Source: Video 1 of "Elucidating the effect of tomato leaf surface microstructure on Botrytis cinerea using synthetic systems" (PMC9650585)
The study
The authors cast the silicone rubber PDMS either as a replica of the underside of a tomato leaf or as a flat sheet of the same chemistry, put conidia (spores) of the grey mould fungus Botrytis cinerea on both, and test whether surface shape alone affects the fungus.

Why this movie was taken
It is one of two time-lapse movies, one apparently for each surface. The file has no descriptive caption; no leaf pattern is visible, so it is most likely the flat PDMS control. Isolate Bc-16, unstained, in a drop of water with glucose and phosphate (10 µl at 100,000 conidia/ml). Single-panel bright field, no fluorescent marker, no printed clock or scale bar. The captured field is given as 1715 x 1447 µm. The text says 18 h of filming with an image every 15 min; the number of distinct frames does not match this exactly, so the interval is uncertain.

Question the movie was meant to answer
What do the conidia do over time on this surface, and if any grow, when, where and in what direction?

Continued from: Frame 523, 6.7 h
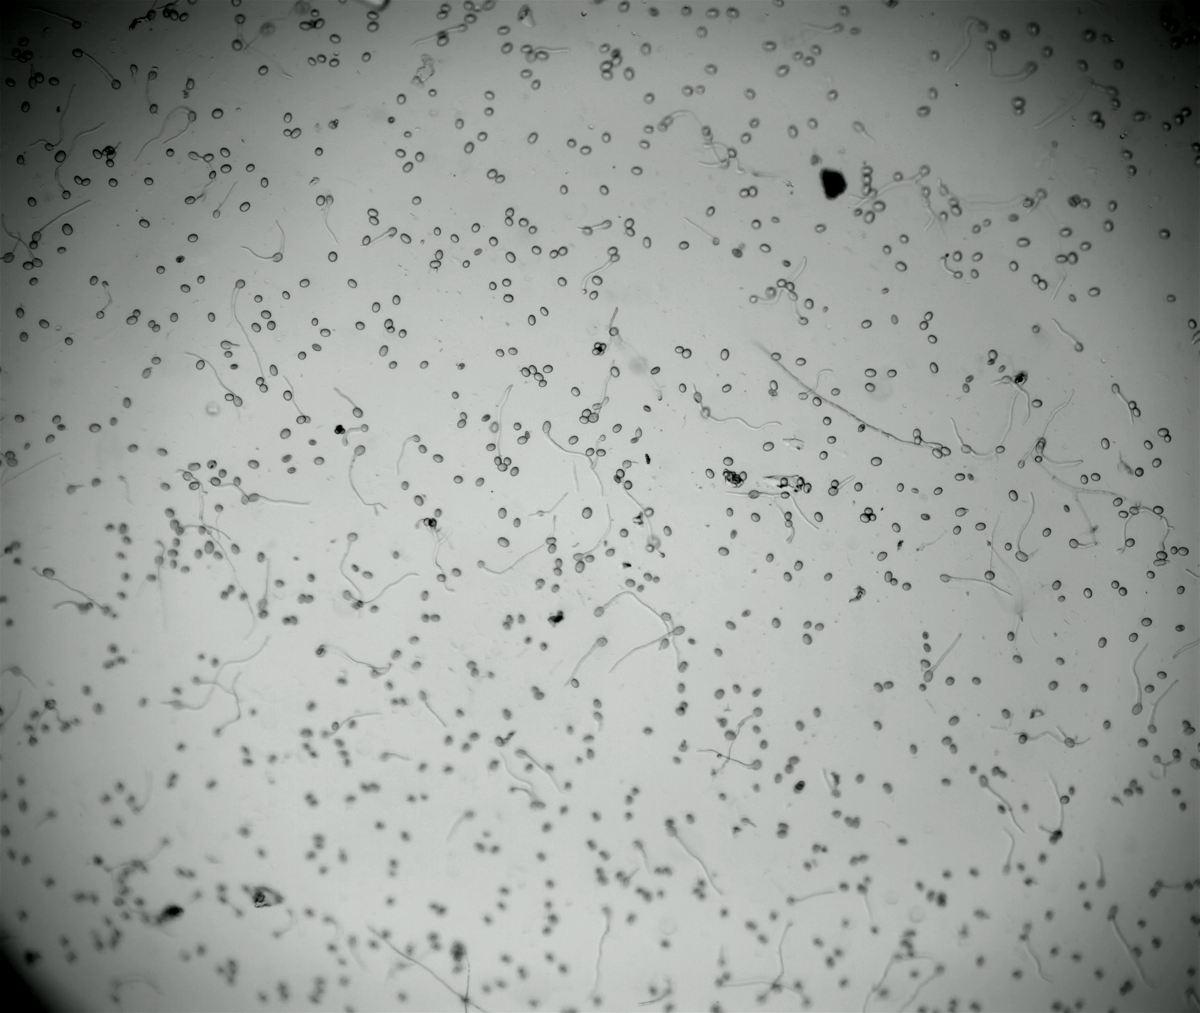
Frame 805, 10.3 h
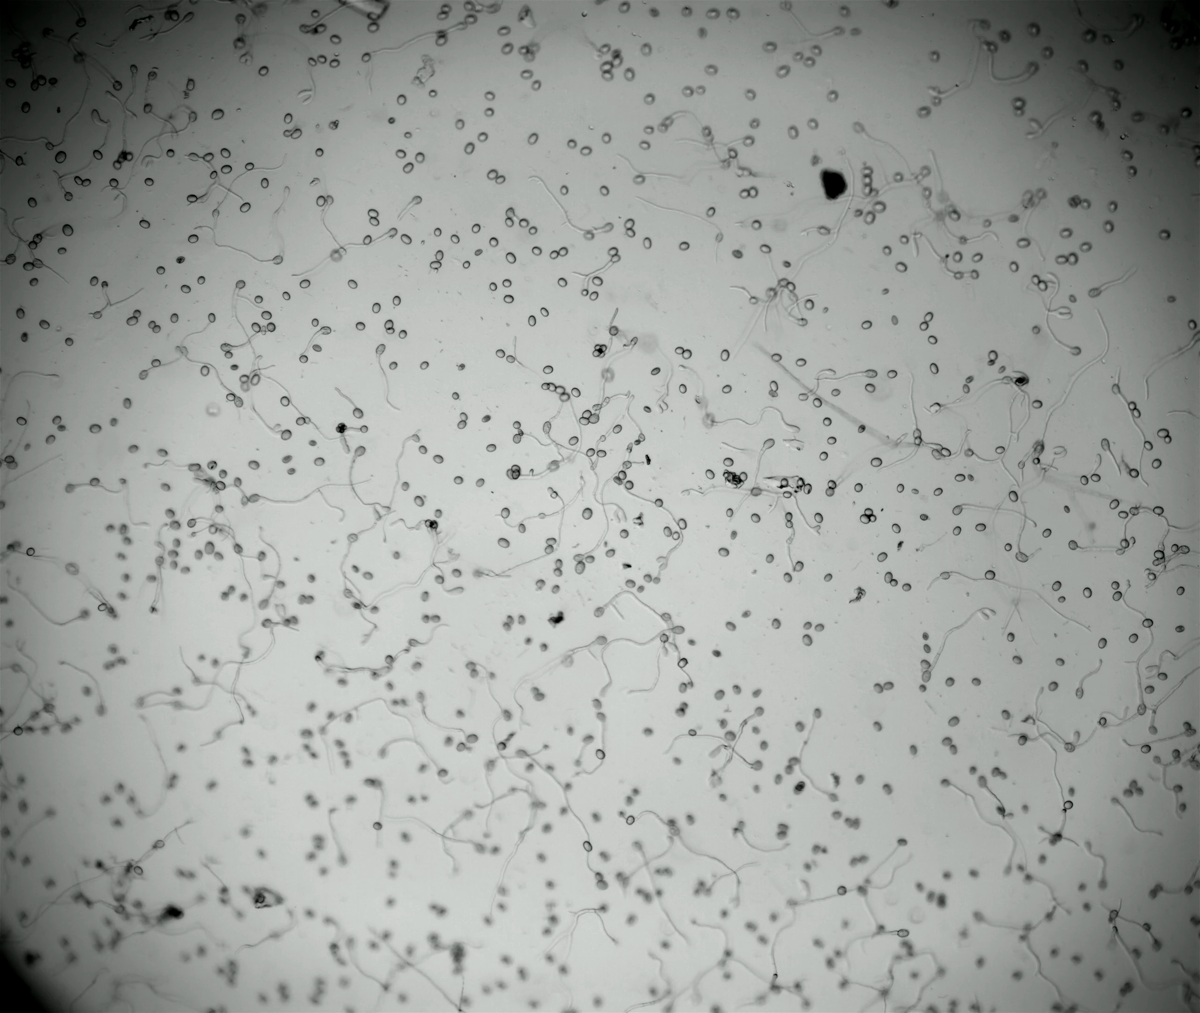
The germlings are becoming a loose network of branched hyphae, and this is the fastest spread so far: in the sharply focused area the visible hyphal length roughly doubles between 6.7 and 10.3 h. More conidia have put out tubes, bringing the total to roughly a quarter, though crossing tubes make counting hard and most spores are still bare ovals. Tubes I can follow have gained about 50–125 µm, averaging 15–35 µm/h.

Some tips have changed programme. From about 9.3 h several hyphae stopped advancing and divided at the end into two or three short, thick, closely set prongs, like a claw. A tip that meets a hard surface and turns from elongation to repeated local branching would look like this; in other work infection cushions begin as hooked, finger-like hyphal tips (PMC3485016). These are possible beginnings, but compact ordinary branching cannot be excluded.

Other hyphae carry ordinary side branches and keep extending, and some blurred stretches suggest hyphae rising into the drop. Growing hyphae also move spores: several neighbours have been drawn together into a tight clump, so attachment to the PDMS remains weak. Headings remain mixed. Overlaps cannot be called fusions.

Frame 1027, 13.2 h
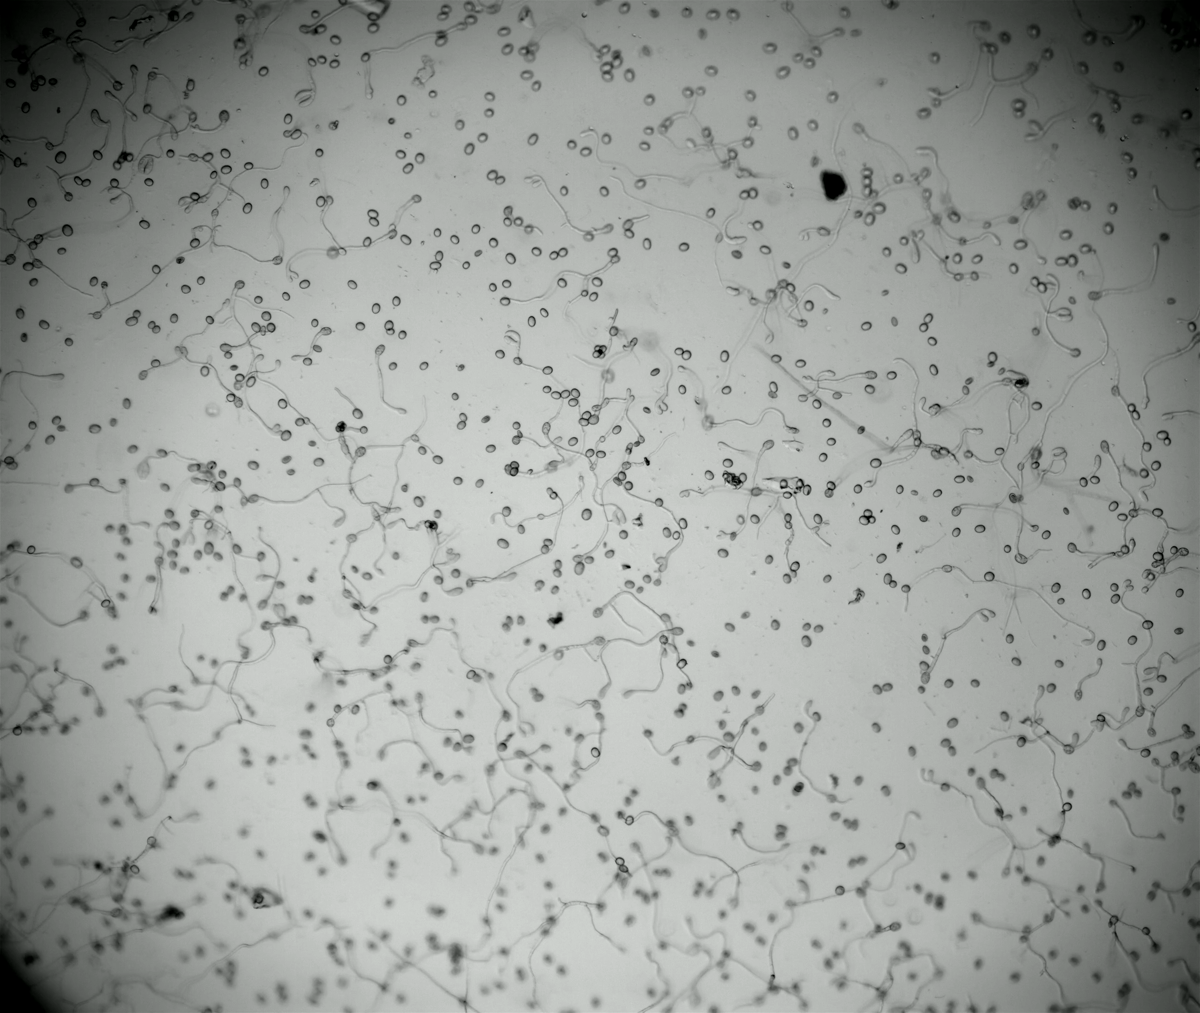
The young mycelium is slowing its spread and starting to connect with itself. Total visible hyphal length rises less steeply than before 10.3 h, yet tips have not stopped: over the last hour one thin hypha advanced about 25 µm and a side branch about 12 µm. Several claw-like tips have stayed where they were at 10.3 h, so part of the slowing comes from tips that have left elongation. Falling glucose, phosphate or oxygen could also contribute, but nothing here reports them.

A first convincing bridge appears between two neighbouring hyphae: by 12.9 h short pegs arise opposite each other on the two walls, and by 13.1 h they form a thin cross-link. Pegs that home on each other are typical of hyphal fusion. *B. cinerea* is known to fuse through tubes between germlings (PMC4010548), which lets separate germlings share nutrients and nuclei. Fusion is probable here, but flow of cytoplasm through the link cannot be seen.

Some further conidia have germinated since 10.3 h, but most remain bare ovals, perhaps through dormancy, self-inhibition or death. Some hyphae have swung aside and nearby spores have moved with the tangle, again indicating weak attachment. Hyphae still share no common heading.

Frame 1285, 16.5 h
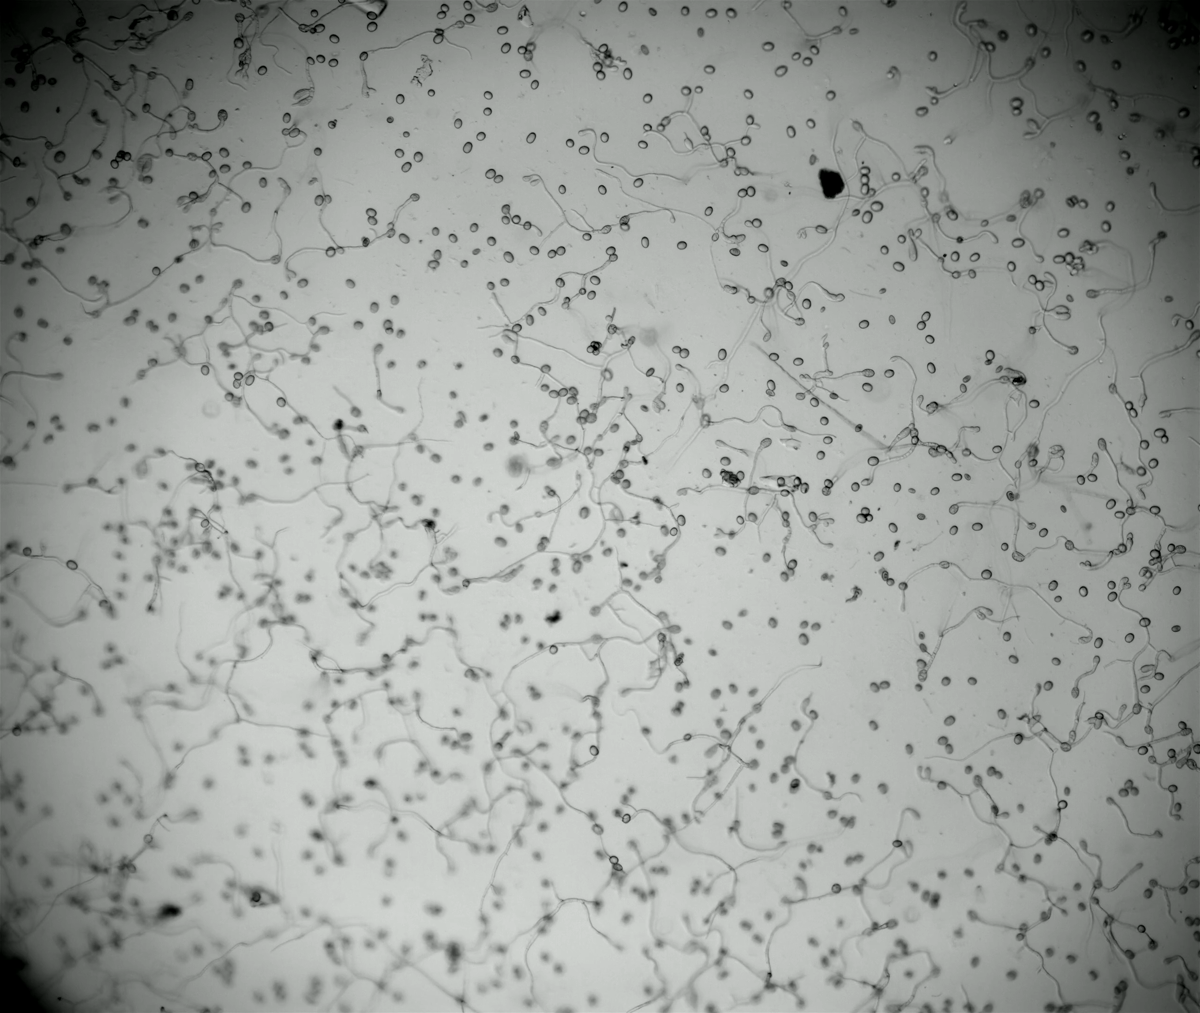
The mycelium now grows at selected sites and increasingly ties itself together. One hypha advanced roughly 100 µm and another now bridges about 130 µm between two spore groups, but visible hyphal length has risen by only about a tenth since 13.2 h. Growth is probably confined to the better-supplied hyphae as glucose, phosphate or oxygen runs down, though a drying drop could do the same.

Finger-like tufts are forming. At one contact point, several short branches appeared from about 14.9 h and by 16.5 h make a compact bundle, while older claw-like tips elsewhere have thickened in place. Early infection cushions are plausible: in other work only mature, branched hyphae can make them, and a hydrophobic plastic is hard enough to trigger it (PMC11766268). Dense ordinary branching could look similar.

The cross-link seen by 13.1 h has persisted, and new side pegs now leave some hyphae almost straight toward a neighbouring hypha. This strengthens the case for fusion, although mere contact remains possible.

Most conidia are still bare ovals, so late germination adds little. The clump of spores gathered earlier has blurred far more than its neighbours since about 14.4 h, so hyphae have probably lifted it off the surface.

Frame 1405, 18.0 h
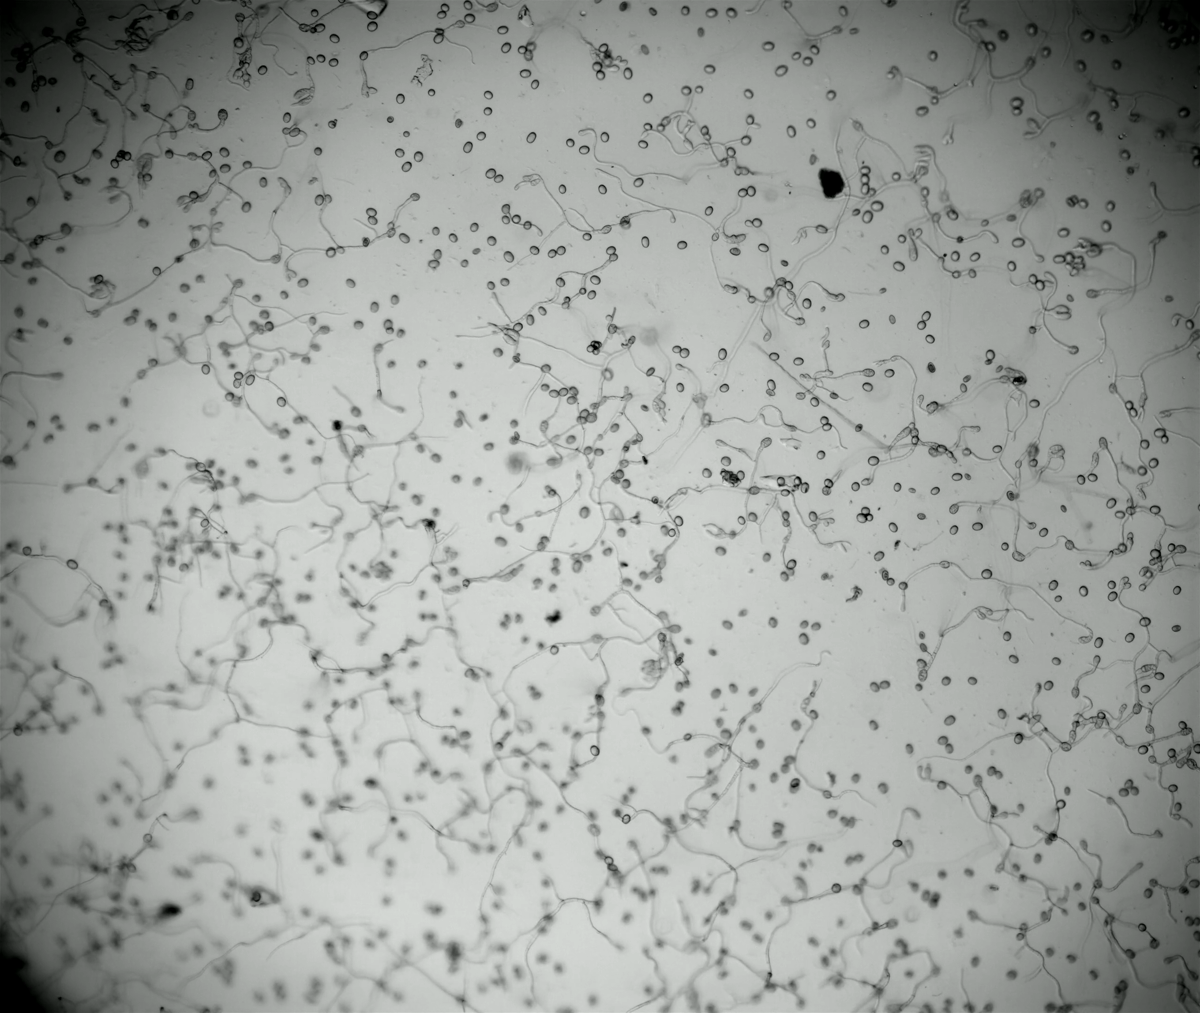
The mycelium is now putting more of its growth into repeated local branching and cross-links than into long-distance spread. Several hyphae carry compact tufts of curled, finger-like tips, scattered across the sheet; the one that began near 14.9 h has filled out into a bundle a few tens of micrometres wide. This strengthens the case for early infection cushions, which in other work *B. cinerea* forms as branched, claw-like bundles of hyphae on glass or hydrophobic plastic (PMC11766268). If so, contact and nutrients suffice without plant chemistry, but dense ordinary branching would look similar, and neither attachment nor penetration can be judged here.

Neighbouring hyphae are also joining. One side peg that had left its parent hypha by 16 h has crossed a gap of about 40 µm almost straight and reached the hypha opposite by about 18 h; another such link closed by about 17 h. Directed growth onto a neighbour makes fusion probable, and a fused network could move nutrients toward the tufts, although no flow is visible.

Extension continues slowly at some other tips. More than half of the conidia still look ungerminated at 18 h. The hyphae still share no heading, as expected without surface relief.

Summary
*Botrytis cinerea* conidia are resting spores that sense sugar, phosphate and contact, then build a polarised tip that grows by adding new membrane and wall. Here germination was strongly staggered. At least two spores already had outgrowths when filming began, about one in a hundred had a tube by 1 h, about one in eleven by 4.3 h, one in six by 6.7 h and roughly a quarter by 10.3 h. Tubes mostly grew at about 15–35 µm/h, occasionally faster, and became branched hyphae whose visible length roughly doubled between 6.7 and 10.3 h. Spread then slowed without a general stop. From about 9.3 h some tips stayed in place and divided into claw-like prongs, and by 16.5–18 h tight tufts of finger-like branches had formed, a possible move from exploring towards building infection structures. From about 12.9 h, pegs linked neighbouring hyphae, probably by fusion. More than half of the conidia still looked ungerminated at the end, and the original threads never clearly grew.

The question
The movie answers this largely. For timing, the 0.0 to 1.0 h frames show a few early tubes among resting conidia, the 4.3 h frame shows scattered tubes from single and clustered spores, and the 13.2 and 18.0 h frames show branched, partly linked hyphae across the field. For direction, 56 tubes at 4.3 h showed no significant shared heading, as expected without relief; later, some side pegs grew directly toward a neighbouring hypha. The germinated fractions were counted by eye and are approximate, because hyphae overlap and the lower part is blurred. No simple swollen appressorium was resolved. The companion movie shows leaf relief, so this one is the flat control, but one movie of each surface cannot show whether surface shape alters behaviour.

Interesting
Many conidia never visibly germinated in 18 h, although neighbours in the same drop did. In other work sugar on glass, or a hydrophobic plastic alone, made nearly all conidia germinate (PMC3032640). Dead spores, deeper dormancy or self-inhibition could explain the difference. I am confident of the split, not its cause; viability staining, spore dilution and varied glucose or phosphate would separate these.

Claw-like tips arose hours before the compact tufts, at scattered sites, and some hardly moved afterwards. If they are infection cushions in the making, the fungus starts them without plant chemistry, perhaps prompted by contact or falling nutrients. Confidence is high for the tip change and low for its identity. Higher magnification, a cushion-associated gene reporter and nutrient replenishment would test this.

Pegs crossed gaps of up to about 40 µm and met a neighbouring hypha. Fusion would turn separate germlings into one network that shares food. I am confident of the contact and moderately so of fusion; a labelled-nucleus or photoactivated dye transfer experiment, or a fusion-deficient mutant, would decide.

Germinating spores were nudged, gathered into a clump and later probably lifted as hyphae grew. Adhesion to PDMS may therefore be weak, with growth carrying spores away from surface cues. I am fairly confident of the movement and less of the lifting; z-stacks and wash-off assays on both surfaces would check it.

